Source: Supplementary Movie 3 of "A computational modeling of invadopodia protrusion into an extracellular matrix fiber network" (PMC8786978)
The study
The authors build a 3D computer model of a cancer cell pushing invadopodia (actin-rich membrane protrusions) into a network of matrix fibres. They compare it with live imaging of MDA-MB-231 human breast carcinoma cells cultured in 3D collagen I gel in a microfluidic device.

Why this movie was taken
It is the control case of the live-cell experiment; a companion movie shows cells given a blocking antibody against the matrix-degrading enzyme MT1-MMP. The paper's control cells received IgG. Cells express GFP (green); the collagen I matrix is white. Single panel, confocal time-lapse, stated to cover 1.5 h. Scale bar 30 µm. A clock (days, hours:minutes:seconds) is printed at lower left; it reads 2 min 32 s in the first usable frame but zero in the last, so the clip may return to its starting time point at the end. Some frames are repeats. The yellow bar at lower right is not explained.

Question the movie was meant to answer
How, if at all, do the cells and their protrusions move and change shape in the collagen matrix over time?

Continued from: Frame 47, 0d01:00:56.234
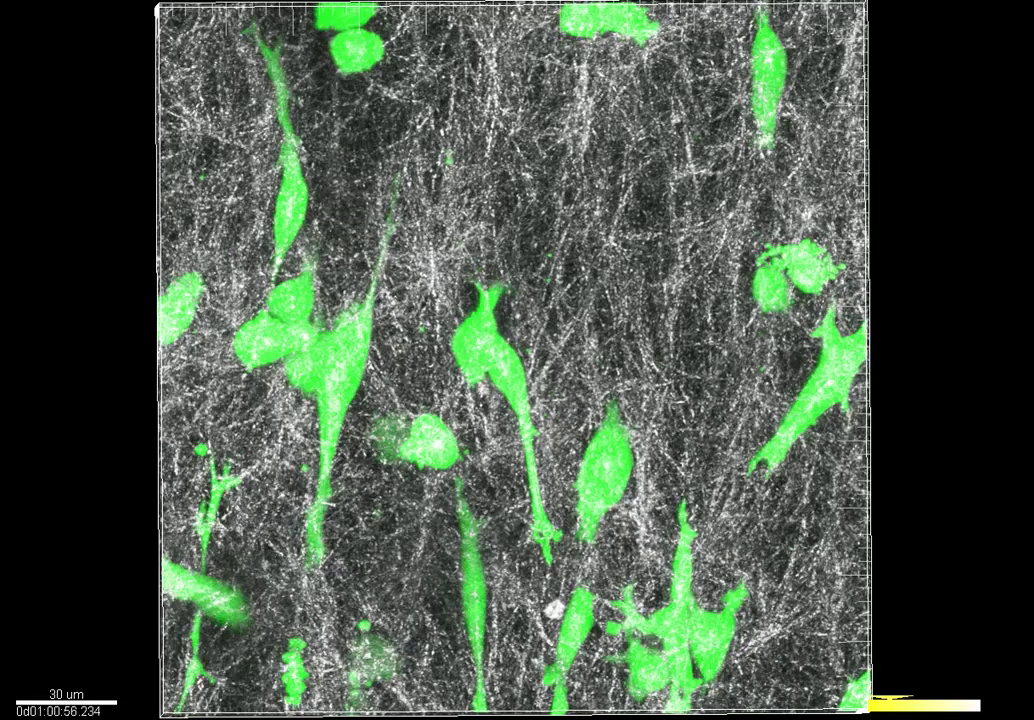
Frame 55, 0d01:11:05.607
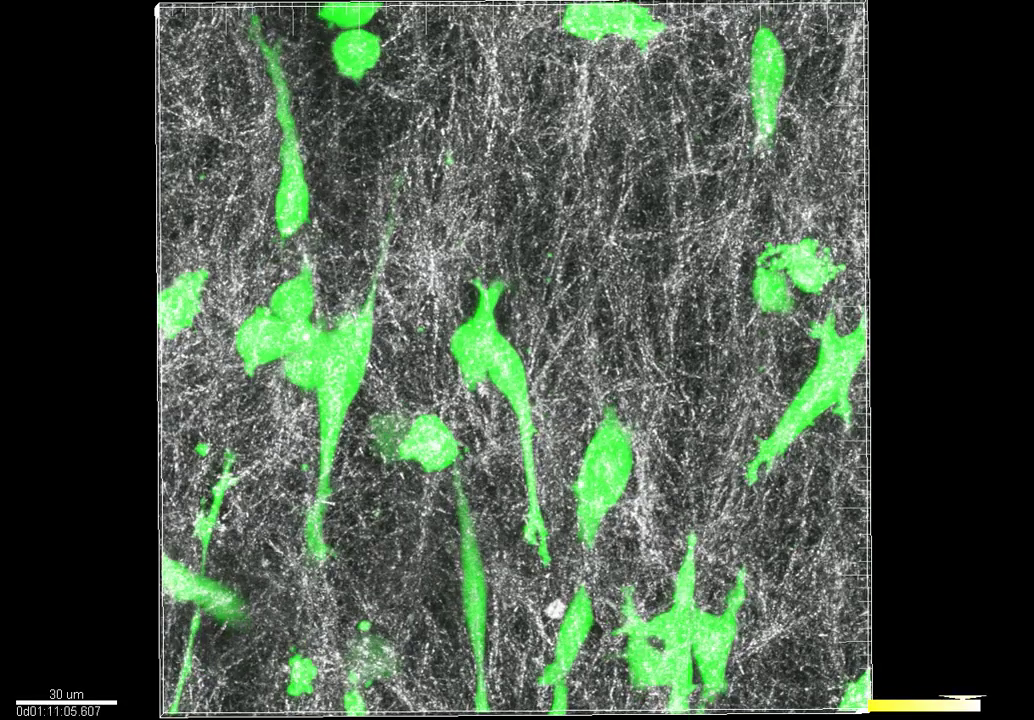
Many cells are pruning protrusions through quick retractions, so much recent growth is being undone. The branched group draws in its axial process by about 10 µm, most of it between 63:28 and 66:01 at over 2 µm/min. That cancels the extension seen at 53 minutes and suggests its tip adhesion yielded under actomyosin tension. The upper-left spindle withdraws its fine lower tail by roughly 10 µm, leaving a blunt, swollen end, as if contraction returned cytoplasm to the body, while its upper process keeps its gains.

The slender spindle goes against the trend: its upper process thins and lengthens by a few micrometres, meeting the outline of the rounded cell above by 63:28 and staying there, perhaps a contact, though projection could overlap cells at different depths.

The upper-right cell rounds off its upper end, retreating about 5 µm while its lower process persists. The long oblique cell merges its two lower prongs and advances that tip 2 to 3 µm as its upper prong shortens and its side spike regrows, a renewed but unproven polarity. The central cell's lacy foot consolidates, and the lower-left cell drops its side branches, consistent with the axial bias.

No obvious channel remains where the axial process withdrew, though overlying fibres could hide a narrow one.

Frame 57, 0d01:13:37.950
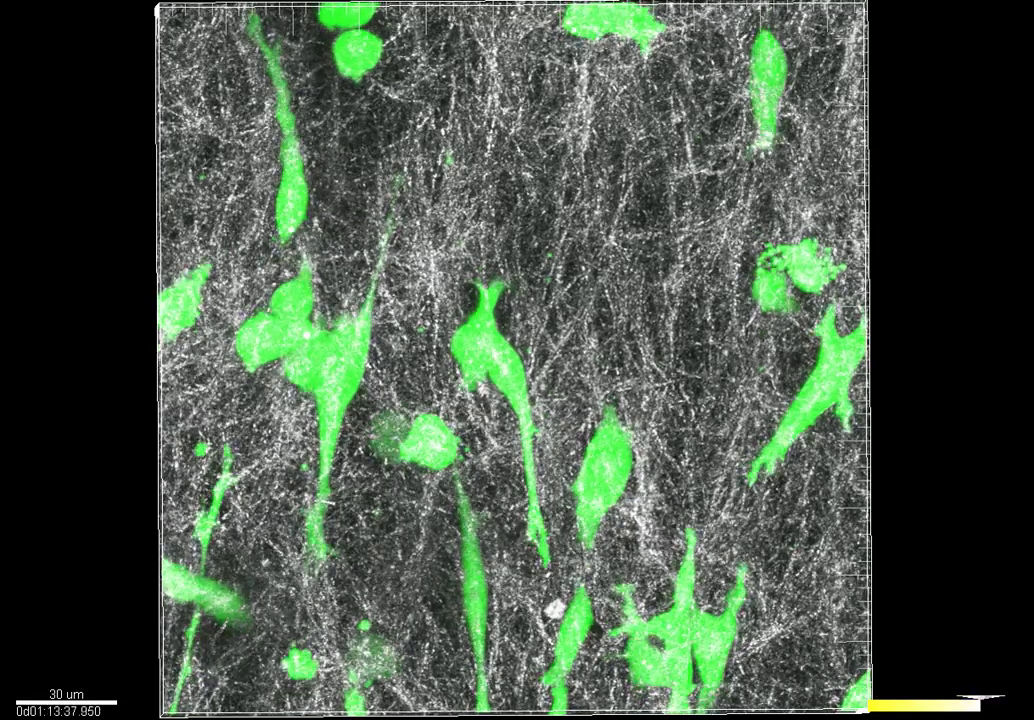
The cells are replacing some of the protrusions they just pruned, still with little net travel. The long oblique cell re-extends its upper prong by about 3 µm and absorbs the knob beside it, while its lower tip holds its position but splits into small teeth again. That weakens the renewed polarity I suggested: both ends still appear to be probing or gripping fibres.

The branched group regrows its axial process by about 2 µm and pushes its side process outward by a few micrometres, ending in a small fork. The same site can therefore resume protrusion soon after a retraction, probably through renewed actin assembly. The lower-left cell also lengthens its upper tip slightly, and the central cell's foot narrows further.

The small lower-edge cell loses its lower lobe and rounds up, consistent with cortical contraction and weak adhesion, though its fate remains unclear. No cleared collagen track appears.

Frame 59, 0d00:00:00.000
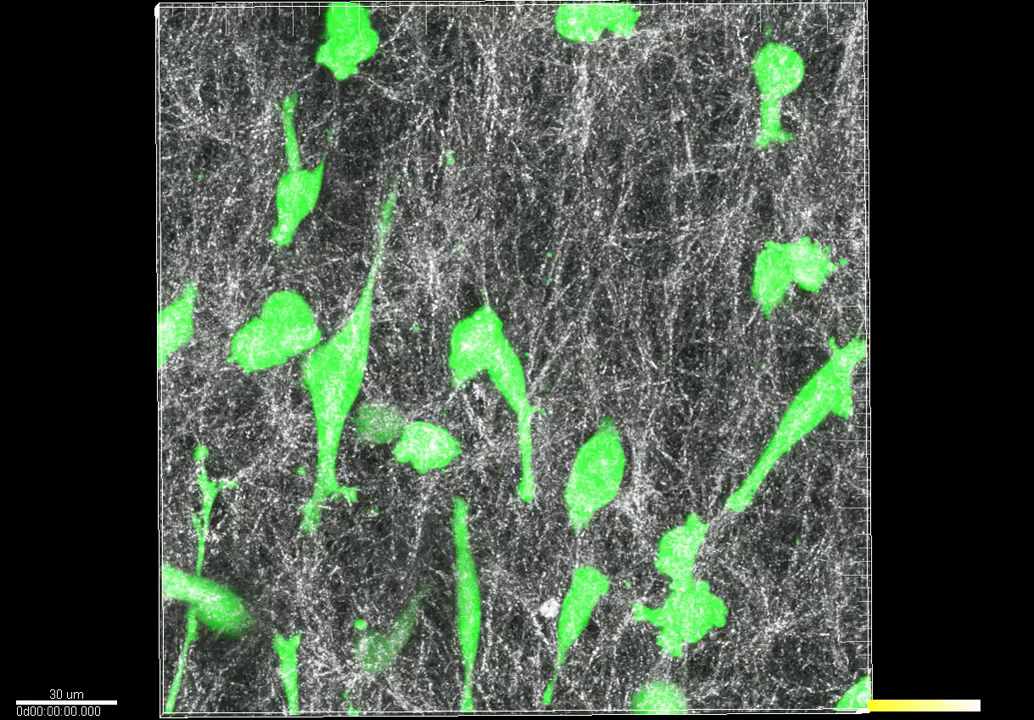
The clock has returned to zero, so this is the starting state again, not cells reversing their growth. Comparing it with 73:38 shows the net result: cell bodies stayed within about 5 µm of where they began in nearly every cell, while some processes made lasting gains. The upper-left spindle's upper process gained about 27 µm, the central cell's lower process about 19 µm and the slender spindle's upper process about 10 µm. The first two average about 0.3 to 0.4 µm/min, below the 1 µm/min bursts, as expected if extension is interrupted by pauses and retractions. Actin probably drives the tips, but long protrusions of this cell line are reported to rest on microtubules (PMC3534040), which may be why these persist.

The long oblique cell remained about 10 µm short of its starting reach. A collagen bundle links its tip to the touching pair at zero but is much less distinct later, consistent with traction released by the recoil. Across the field, the fibre pattern changed more within a few micrometres of cells than farther away, so the cells probably reworked the gel they touched. Near that pair, compact cells gave way to the branched group, while the small lower-edge spindle became round and lobed.

No obvious cleared track accompanies the longest processes, so protrusion is dynamic here but MT1-MMP's role needs the antibody comparison.

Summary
MDA-MB-231 cells in collagen probably extend by actin polymerisation, hold fibres through integrins and retract by actomyosin contraction. MT1-MMP should be active in these controls, but no marker reports it. Here the cells continually remodelled protrusions while most bodies stayed within about 5 µm of their start. Between about 2.5 and 10 min, the long oblique cell lost its lower hold and shortened by roughly 33 µm, at 7 µm/min and then slower, as expected for adhesion failure and recoil. From about 13 min it re-extended at 0.4 µm/min on average, with a burst of 1.7 µm/min near 30 min, and was still 10 µm short of its starting reach at 73:38. The upper-right cell lost and rebuilt its lower process repeatedly. Sustained growth ran alongside this cycling: by 73:38 the upper-left spindle's upper process had gained about 27 µm and the central cell's lower process about 19 µm. From about 30 min a round cell spread beside the touching pair, forming a branched group. Long processes mostly followed the axis of the collagen fibres, consistent with contact guidance, and side-branches were often short-lived. Late on, at 63 to 66 min, the branched group's axial process retracted sharply. The clock then returned to zero.

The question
The cells change shape markedly but travel little in just over an hour. Protrusions extend, branch, retract and regrow, and a few make lasting gains. Retraction is shown by comparing 2:32 with 15:14, and re-extension of the same cell by 15:14, 35:32 and 60:56. Comparing 0:00 with 60:56 shows long growth from nearly stationary bodies in the upper-left spindle and central cell. The movie therefore answers clearly how shape changes, but only partly how cells move: projection can hide depth movement, and the clip ends at 73:38, not 90 min. Bursts near 1 µm/min are several times faster than the 0.15 µm/min reported for invadopodia elongating along a thin collagen layer in this cell line (PMC6814785), so these are mainly pseudopods. No cleared track is obvious, but cleavage in this cell line concentrates ahead of the nucleus rather than at the tip (PMC6015082), so that does not exclude MT1-MMP activity. In the companion antibody movie the few cells present also keep reshaping, so a difference needs many cells and a cleaved-collagen readout.

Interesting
First, the upper-left spindle extends far while its body barely advances (0:00 to 60:56). The nucleus may be too large for the pores, or the rear may stay anchored. The mismatch is clear, the cause a guess. In this cell line, larger pores made protease activity dispensable for invasion (PMC6015082). Label nuclei and adhesions, vary pore size, and block MT1-MMP.

Second, a collagen bundle joins the oblique cell's tip to the touching pair at 0:00 and is much less distinct after the recoil. The cells may have been mechanically linked through fibres, yet nearby fibres shifted by well under 1 µm on release. I am moderately confident of the change, less of tension. Cut the bundle by laser, track fibre strain, and inhibit myosin II.

Third, the small lower-edge spindle swells into rounded lobes by 50:46 and is compact by 73:38. In the right-hand pair, one cell carries small beads from the start and a gap in the other widens into a beaded strand by 35:32. Blebbing, amoeboid conversion, phototoxicity or death could explain either. The shape changes are clear, their meaning uncertain. Use membrane and caspase reporters, longer imaging and lower light doses.

